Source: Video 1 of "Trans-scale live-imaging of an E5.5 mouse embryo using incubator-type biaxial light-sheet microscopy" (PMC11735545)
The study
The authors build a light-sheet microscope inside a two-layered incubator, with two detectors that take images along two perpendicular axes (called horizontal and vertical). They test how laser scanning conditions affect cells, and use the system to film living early post-implantation mouse embryos.

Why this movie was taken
It is part of the test of long-term imaging under the chosen illumination conditions; other movies use high-power laser illumination. The embryo is from the R26-H2B-EGFP line, in which all cells express the histone H2B fused to EGFP, so nuclei are fluorescent (shown in grey, 488-nm excitation). It is embedded in collagen gel with culture medium, at 37°C and 5% CO2. Each frame is a maximum intensity projection. The two panels are probably the two perpendicular views of the same embryo; which is which is not labelled. Images were taken every 5 min for 18 h. The caption gives the stage as E6.5, but the related figure covers E5.5 and E6.5, so the starting stage is unsure. No clock or scale bar is visible in the frames supplied.

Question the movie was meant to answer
What happens to the size, shape and nuclei of the embryo during many hours of repeated light-sheet imaging?

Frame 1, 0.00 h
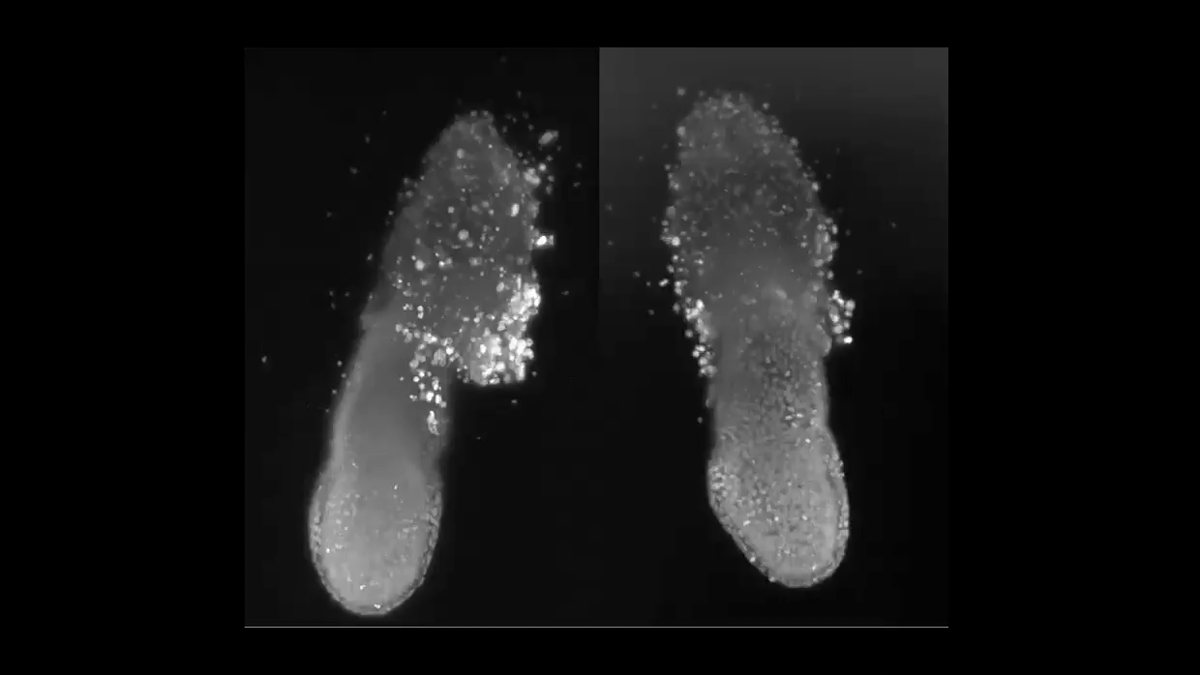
The embryo is a mouse egg cylinder, suspended in gel with its distal tip down. The swollen distal bulb should be the embryonic half: a cup of pluripotent epiblast wrapped in visceral endoderm, an absorptive epithelium that also signals to pattern the epiblast. Above it, the narrower shaft is probably extraembryonic ectoderm under its own endoderm cover, capped by the ectoplacental cone, which would invade the uterus and help build the placenta. Around these stages the epiblast divides very fast, and from about E6.5 cells begin to leave it through the primitive streak. Growth therefore depends on sustained mitosis and intact epithelia, which phototoxicity, poor culture or a stiff gel could each impair; the 18 h recording tests whether both persist.

At the start the cylinder is intact and smooth in both views. H2B-EGFP nuclei form a distinct outer row along the bulb's flanks, fitting visceral endoderm, around a densely packed interior. Scattered brighter nuclei there could be mitotic or dying, since both compact chromatin. The very bright rounded cells clustered where the cone meets the shaft are probably trophoblast or parietal endoderm remnants, some perhaps damaged in dissection. No streak or anterior–posterior axis can be identified, so the exact stage stays open.

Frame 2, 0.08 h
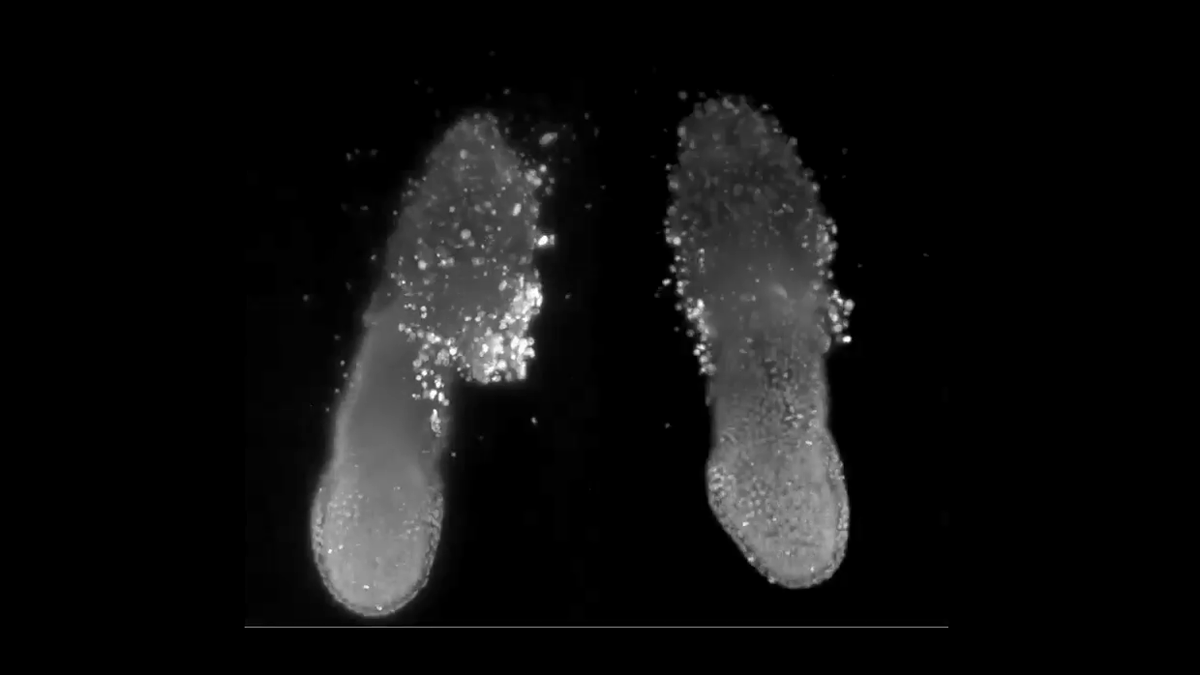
The embryo does not visibly change over these five minutes: the epiblast cup, its visceral endoderm cover, the extraembryonic shaft and the ectoplacental cone keep their size and outline in both views. That is expected, because growth and tissue remodelling in an egg cylinder take hours, and a mitosis usually lasts tens of minutes. The interval therefore shows only that the first exposures caused no immediate collapse or blebbing, and says nothing yet about delayed phototoxicity.

The bright rounded cells around the cone and upper shaft keep almost the same arrangement, so they are probably attached to the embryo or held by the gel. Several faint specks outside it do not keep their places, and are more likely loose debris than migrating cells. No nucleus can be followed through a division or into fragmentation, so the bright nuclei in the bulb remain unassigned. The darker surroundings in one view reflect a drop in background, not lost H2B-EGFP.

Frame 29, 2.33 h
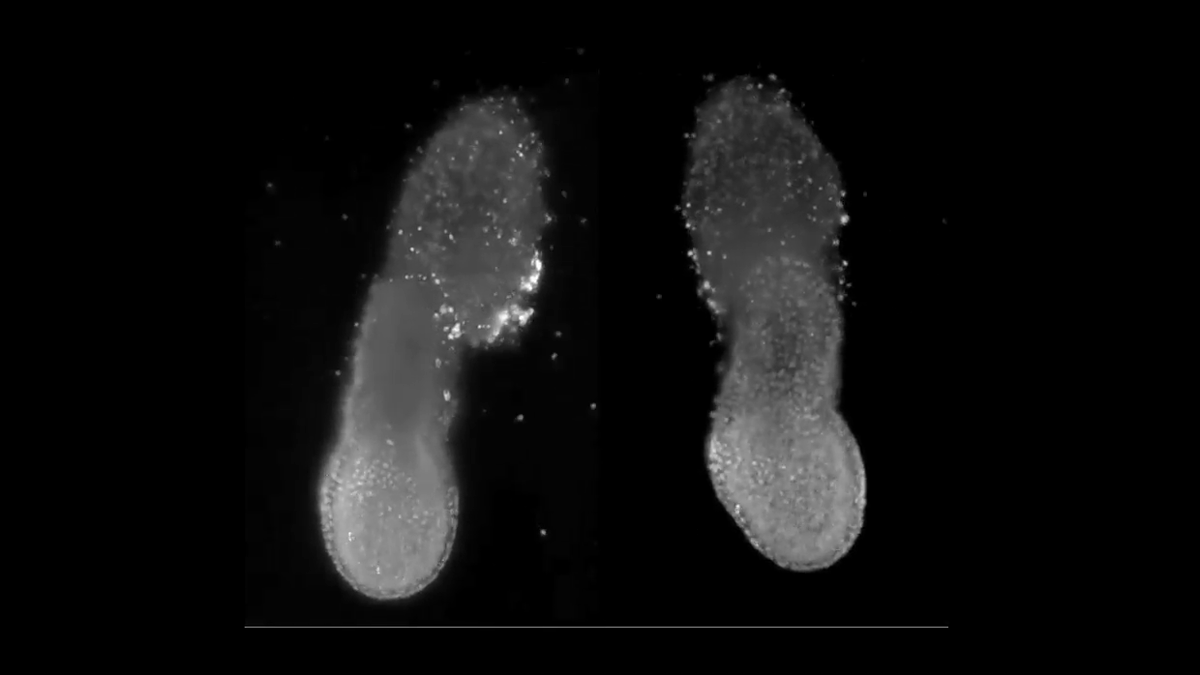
The embryo is losing the rounded, very bright cells around the ectoplacental cone, while its epiblast cup and visceral endoderm stay intact. The cluster beside the shaft shrinks steadily, about halving in the first hour, and the larger bright nuclei over the cone give way to smaller spots. Dissection-damaged trophoblast or parietal endoderm cells are probably condensing their chromatin, dying and detaching; general bleaching fits poorly, because the bulb keeps its H2B-EGFP signal. This weakens my earlier suggestion that these cells were firmly held, and some drifting specks may be shed cells, though none can be traced back.

The bulb widens by about 5% in one view and 12% in the other. Optical sections of the same embryo show one flank of the epiblast cup thickening by roughly 40%, while the cavity hardly changes. A primitive streak could begin this way, on the future posterior side, but crowded or tilted epiblast could look similar. In one view a domed rim of nuclei now marks the shaft's proximal end beneath the cone. Tissue remodelling, reorientation or loss of covering cells could each have exposed it. The bulb shows no widespread nuclear fragmentation.

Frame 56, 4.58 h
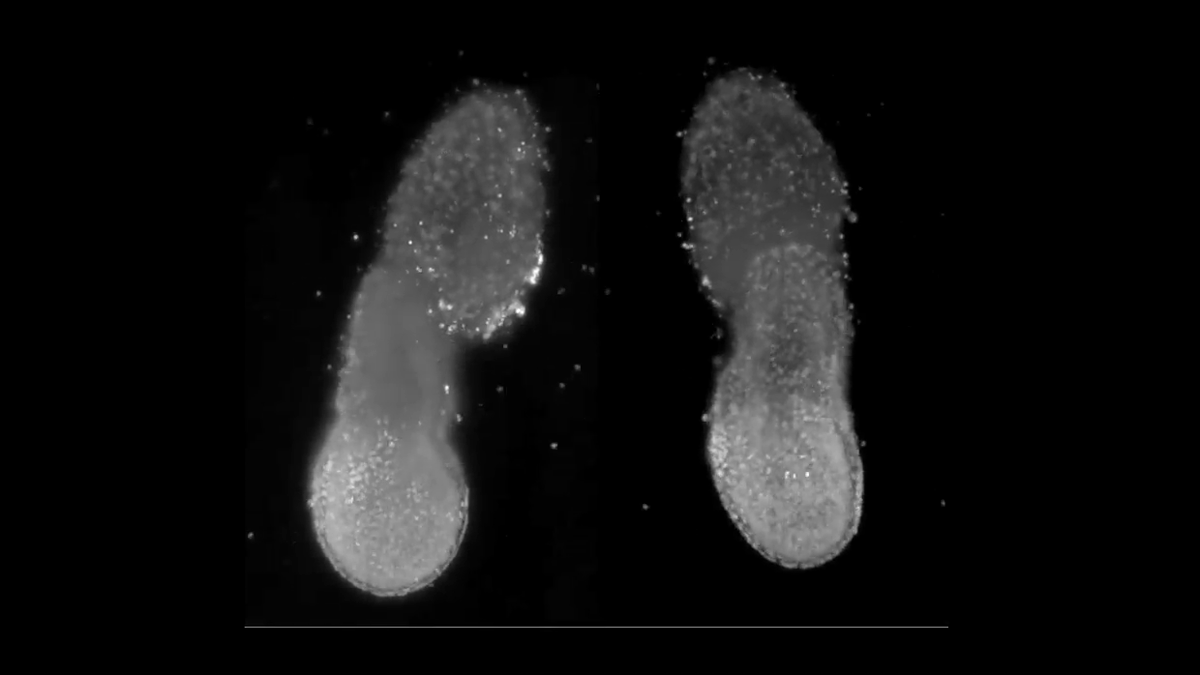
The embryonic half is still growing, but unevenly: its bulb widens by about 14% in one view, while the other view shows little change and the distal tip does not advance. Optical sections of the same embryo explain the difference. The flank that was thickening gains about another third, and tissue bulges into the proamniotic cavity, which narrows. Cells are therefore accumulating in the cup wall, rather than fluid opening the cavity or the cup simply rounding up.

Bright nuclei on this side of the bulb spread gradually toward the extraembryonic boundary. Early mesoderm leaving a streak in the thickened, probably posterior, wall would fit; in other embryos the first mesoderm cells usually head for the extraembryonic region (PMC6450669). Without a lineage marker that remains a guess, and visceral endoderm moving proximally could give the same pattern. Small, very bright chromatin spots come and go in the bulb, consistent with mitoses or brief apoptotic condensation.

The domed shaft end shifts slightly toward the cone, suggesting modest elongation. The cone's bright-cell cluster dwindles more slowly, while its dimmer nuclei and the bulb's epithelial outline persist, arguing against widespread damage so far.

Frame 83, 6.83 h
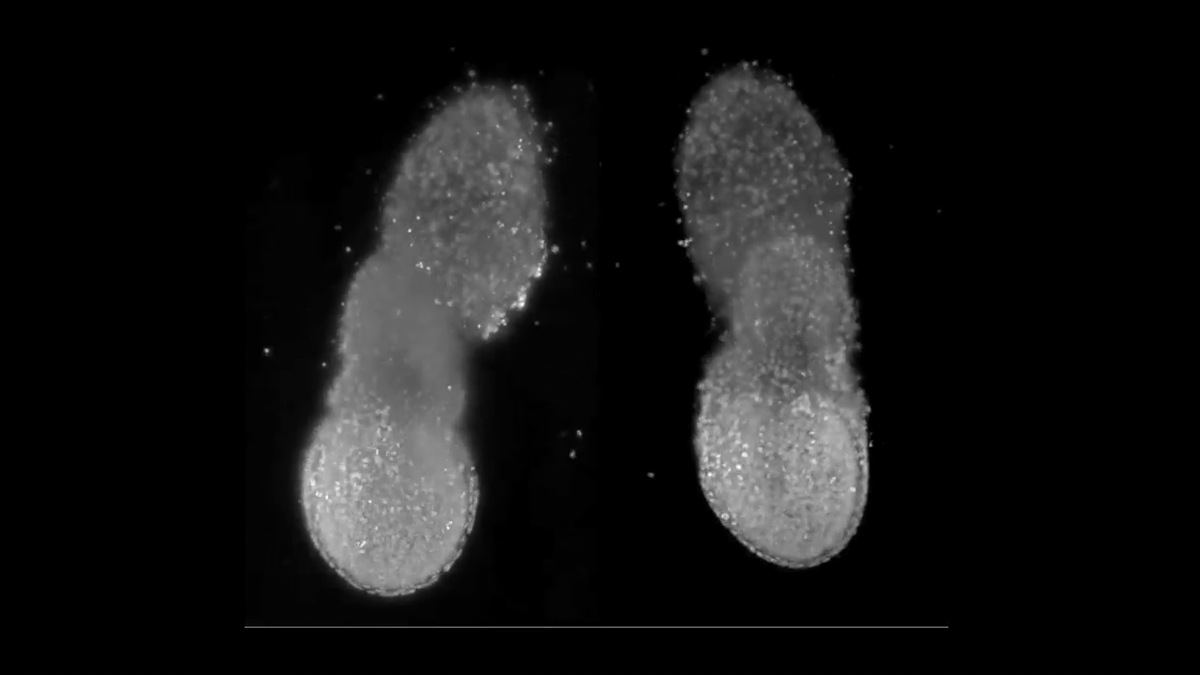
The embryonic half is now enlarging in both perpendicular views, each 10–15% wider. Optical sections of the same embryo show the proamniotic cavity reopening sharply between about 5.3 and 6.1 h, so most of this widening is cavity expansion, probably fluid entering while the epiblast stretches or grows around it. The distal tip stays put and the cup becomes rounder. The thickened flank keeps its extra tissue, so the cup is now clearly asymmetric, as expected if that side is posterior. The extraembryonic shaft also broadens, and its domed end rises slightly into the cone.

Bright nuclei that were packed on one proximal flank disperse around the bulb. Some now lie more distally, while others form a loose line near the middle that reaches farther toward the extraembryonic tissue. Mesoderm spreading from a primitive streak would fit movement in both directions, but so would stretching endoderm or improved visibility of nuclei, and no cell can be followed out of the epiblast. A compact group of bright nuclei persists at the embryonic–extraembryonic boundary, its identity unknown.

The endodermal outline remains continuous, without widespread fragmentation, while the cone's bright cluster keeps shrinking. Cell loss there has not stopped the embryo growing.

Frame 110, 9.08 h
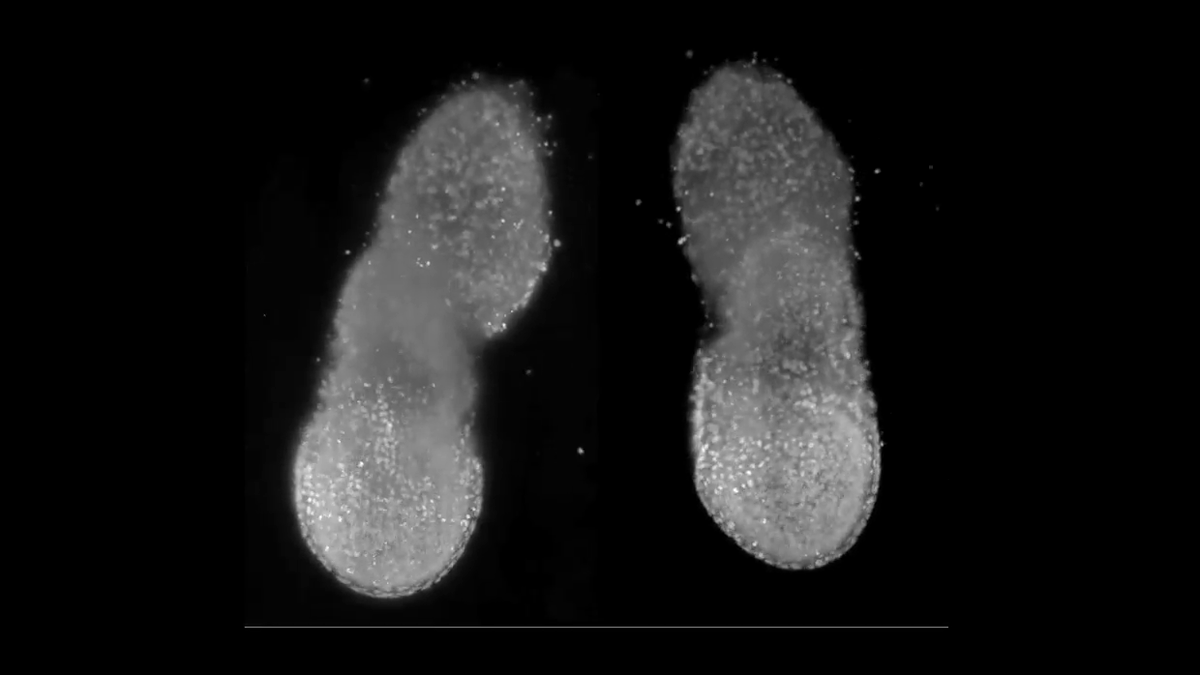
The embryonic half keeps enlarging, each view widening by a further 7–8% while the distal tip barely advances, so the cup still grows mainly in girth. Its cells are dividing: between about 8.2 and 8.8 h several very bright chromatin bars in the bulb each split into two bodies that move apart within 5–10 minutes, as metaphase plates do at anaphase. Proliferation therefore contributes to growth, alongside the widening cavity seen in optical sections.

Bright nuclei on the flanks become more distinct and evenly spaced. In one view they form a broad field with a fairly sharp edge toward the middle of the bulb, most clearly from about 8 h. In sections this field overlies the thickened flank, whereas the opposite wall stays thin and two-layered. Mesoderm wings leaving a posterior primitive streak would look like this. Stretching visceral endoderm, or definitive endoderm inserting into it, remains possible without a lineage marker.

At the embryonic–extraembryonic boundary, the compact bright group loosens, and a transverse row of nuclei just above it becomes clearer. Early extraembryonic mesoderm or a fold is only a guess. The shaft broadens, its dome rises a little farther into the cone, and the cone's bright cells fade further. The endoderm stays continuous.

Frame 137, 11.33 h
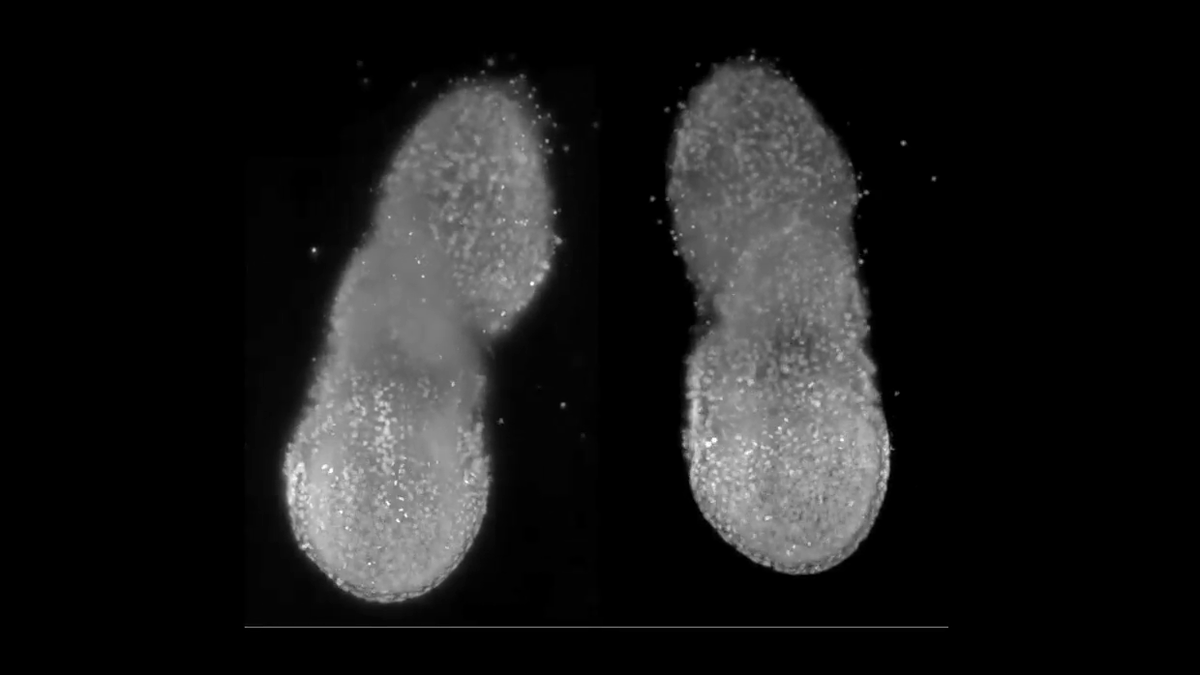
The embryonic half keeps enlarging, and its cells divide visibly as bright nuclei spread. Both views widen by another 8–9% while the distal tip moves only slightly. Near 11.1–11.3 h several neighbouring nuclei just distal to the central column condense almost together into rings and bars, and then appear as paired bars. They fit metaphases passing into anaphase; a separate bright figure on one flank can be followed from about 10.9 h as its two halves move apart. Such a local burst suggests that neighbouring cells are in similar cell-cycle phases, though their layer is unknown.

In one view, the nuclear field on one flank extends across the middle of the bulb, first as a loose band by about 10.2 h, then as scattered nuclei beyond it. Its former sharp edge breaks up proximally but is still visible distally. The perpendicular view keeps a central column of bright nuclei in the proximal bulb, with others on both flanks. A primitive streak seen face-on, with mesoderm wings moving around the epiblast, could give both patterns; endoderm dispersal remains possible.

At the embryonic–extraembryonic boundary, the single transverse row becomes a broader patch of nuclei, possibly early extraembryonic mesoderm, which weakens the simple-fold idea. The endoderm stays continuous, and the cone's nuclei become more distinct as its bright fringe fades.

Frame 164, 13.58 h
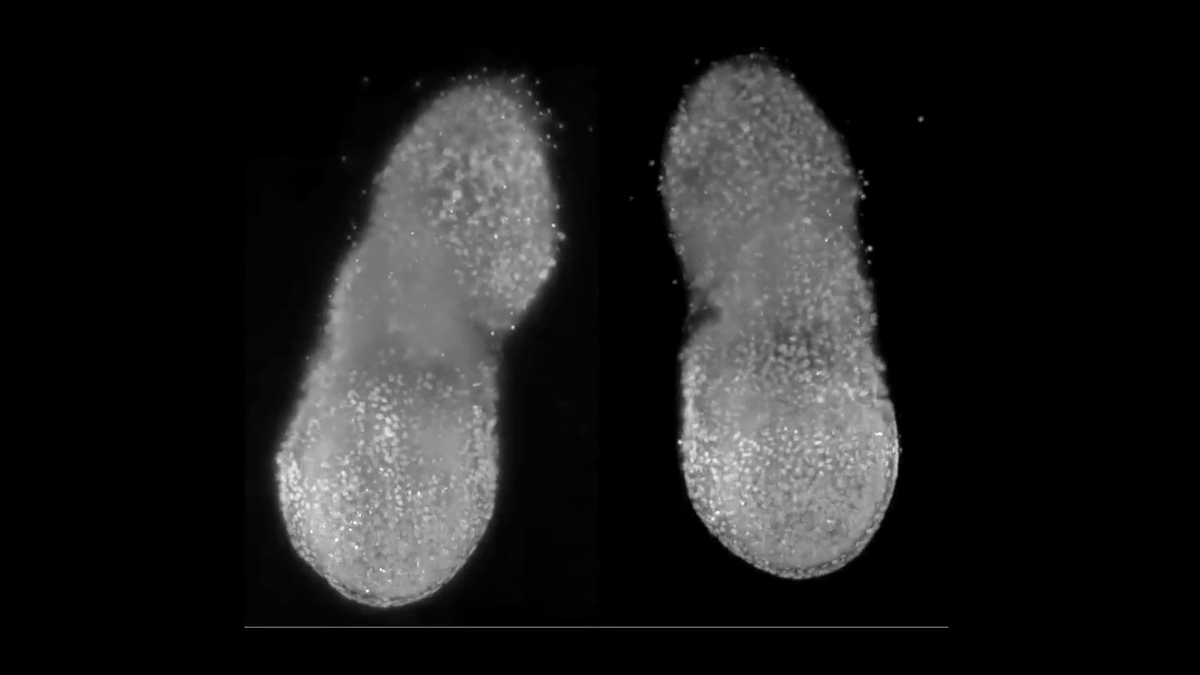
The embryonic half keeps growing in girth, each view widening by about 6–7%, while the distal tip barely advances. Cell division is seen directly: one bright chromatin bar in the bulb at 11.5–11.6 h splits by 11.7 h into two parallel plates, which separate and dim like daughter nuclei by 12 h. Similar bars and rings appear and vanish elsewhere, most noticeably around 12.5–12.8 h. They fit continuing mitosis better than accumulating death, though some could be apoptotic.

In one view, the scattered nuclei beyond the midline fill in to form a band reaching almost to the opposite flank by 13.6 h. The perpendicular view keeps its central column while both flanks stay populated. Mesoderm wings nearly encircling the epiblast would explain both, but dispersing endoderm still could too. A nucleus-poor zone separates this band from the boundary patch, whose nuclei become clearer and more separate; whether they are extraembryonic mesoderm or overlying endoderm remains unknown.

The shaft's domed end loses definition, perhaps because covering nuclei spread over it or the tissue shifts. The endodermal outline stays continuous and the cone's nuclei remain distinct, so no widespread damage is evident.

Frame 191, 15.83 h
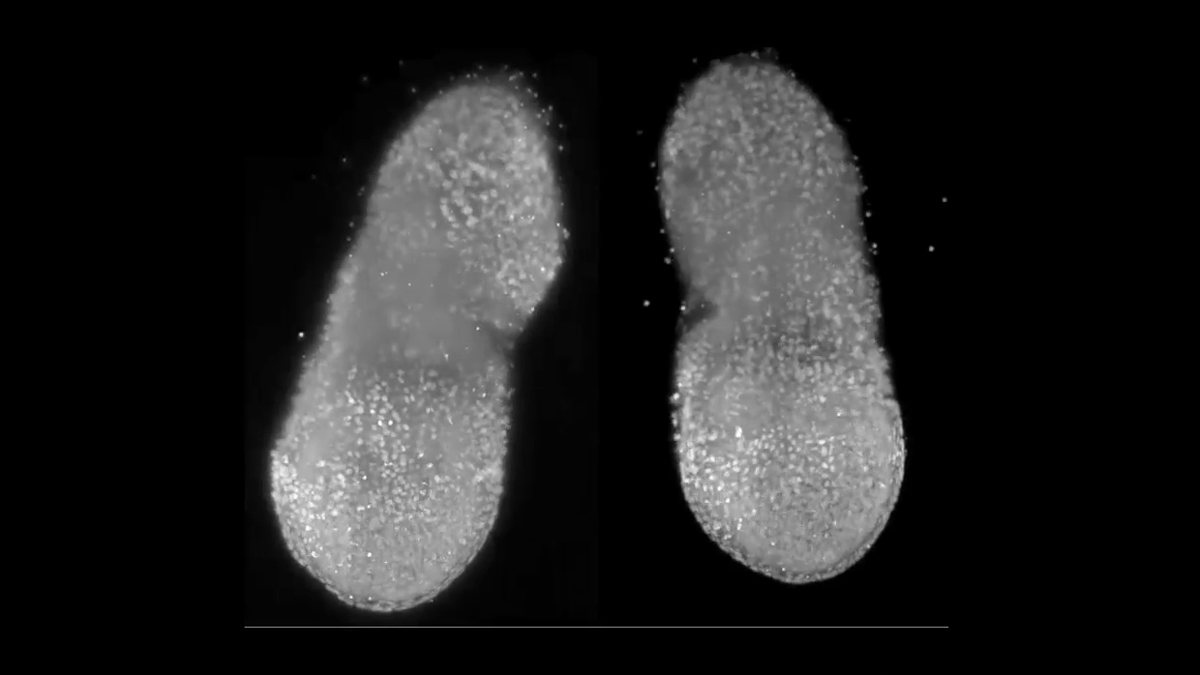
The embryonic half is still growing, mainly in girth: each view widens by about 5%, while the distal tip advances only slightly. The adjoining shaft broadens too. Cells divide in and beside the central column near the embryonic–extraembryonic boundary. There, one condensed nucleus splits into two between 15.3 and 15.4 h, and another between 15.7 and 15.8 h. Nearby, a bright chromatin ring, probably a metaphase plate seen end-on, lasts from about 15.25 to 15.5 h and then gives two bars that move apart. Other compact bodies in the bulb are unassigned, and some could be dying cells.

The column itself loosens, and scattered nuclei partly fill the gap between it and one flank. In the perpendicular view, the boundary patch spreads across the embryo and toward the bulb, narrowing the nucleus-poor zone without closing it. Mesoderm spreading sideways and proximally from a streak would explain both, but rearranging or stretching endoderm could too.

The cone's nuclei look larger and better separated in one view; trophoblast growth or clearer visibility after cell loss could explain this. The endodermal outline stays continuous, so nearly 16 h of imaging has not visibly stopped growth or broken up the tissue.

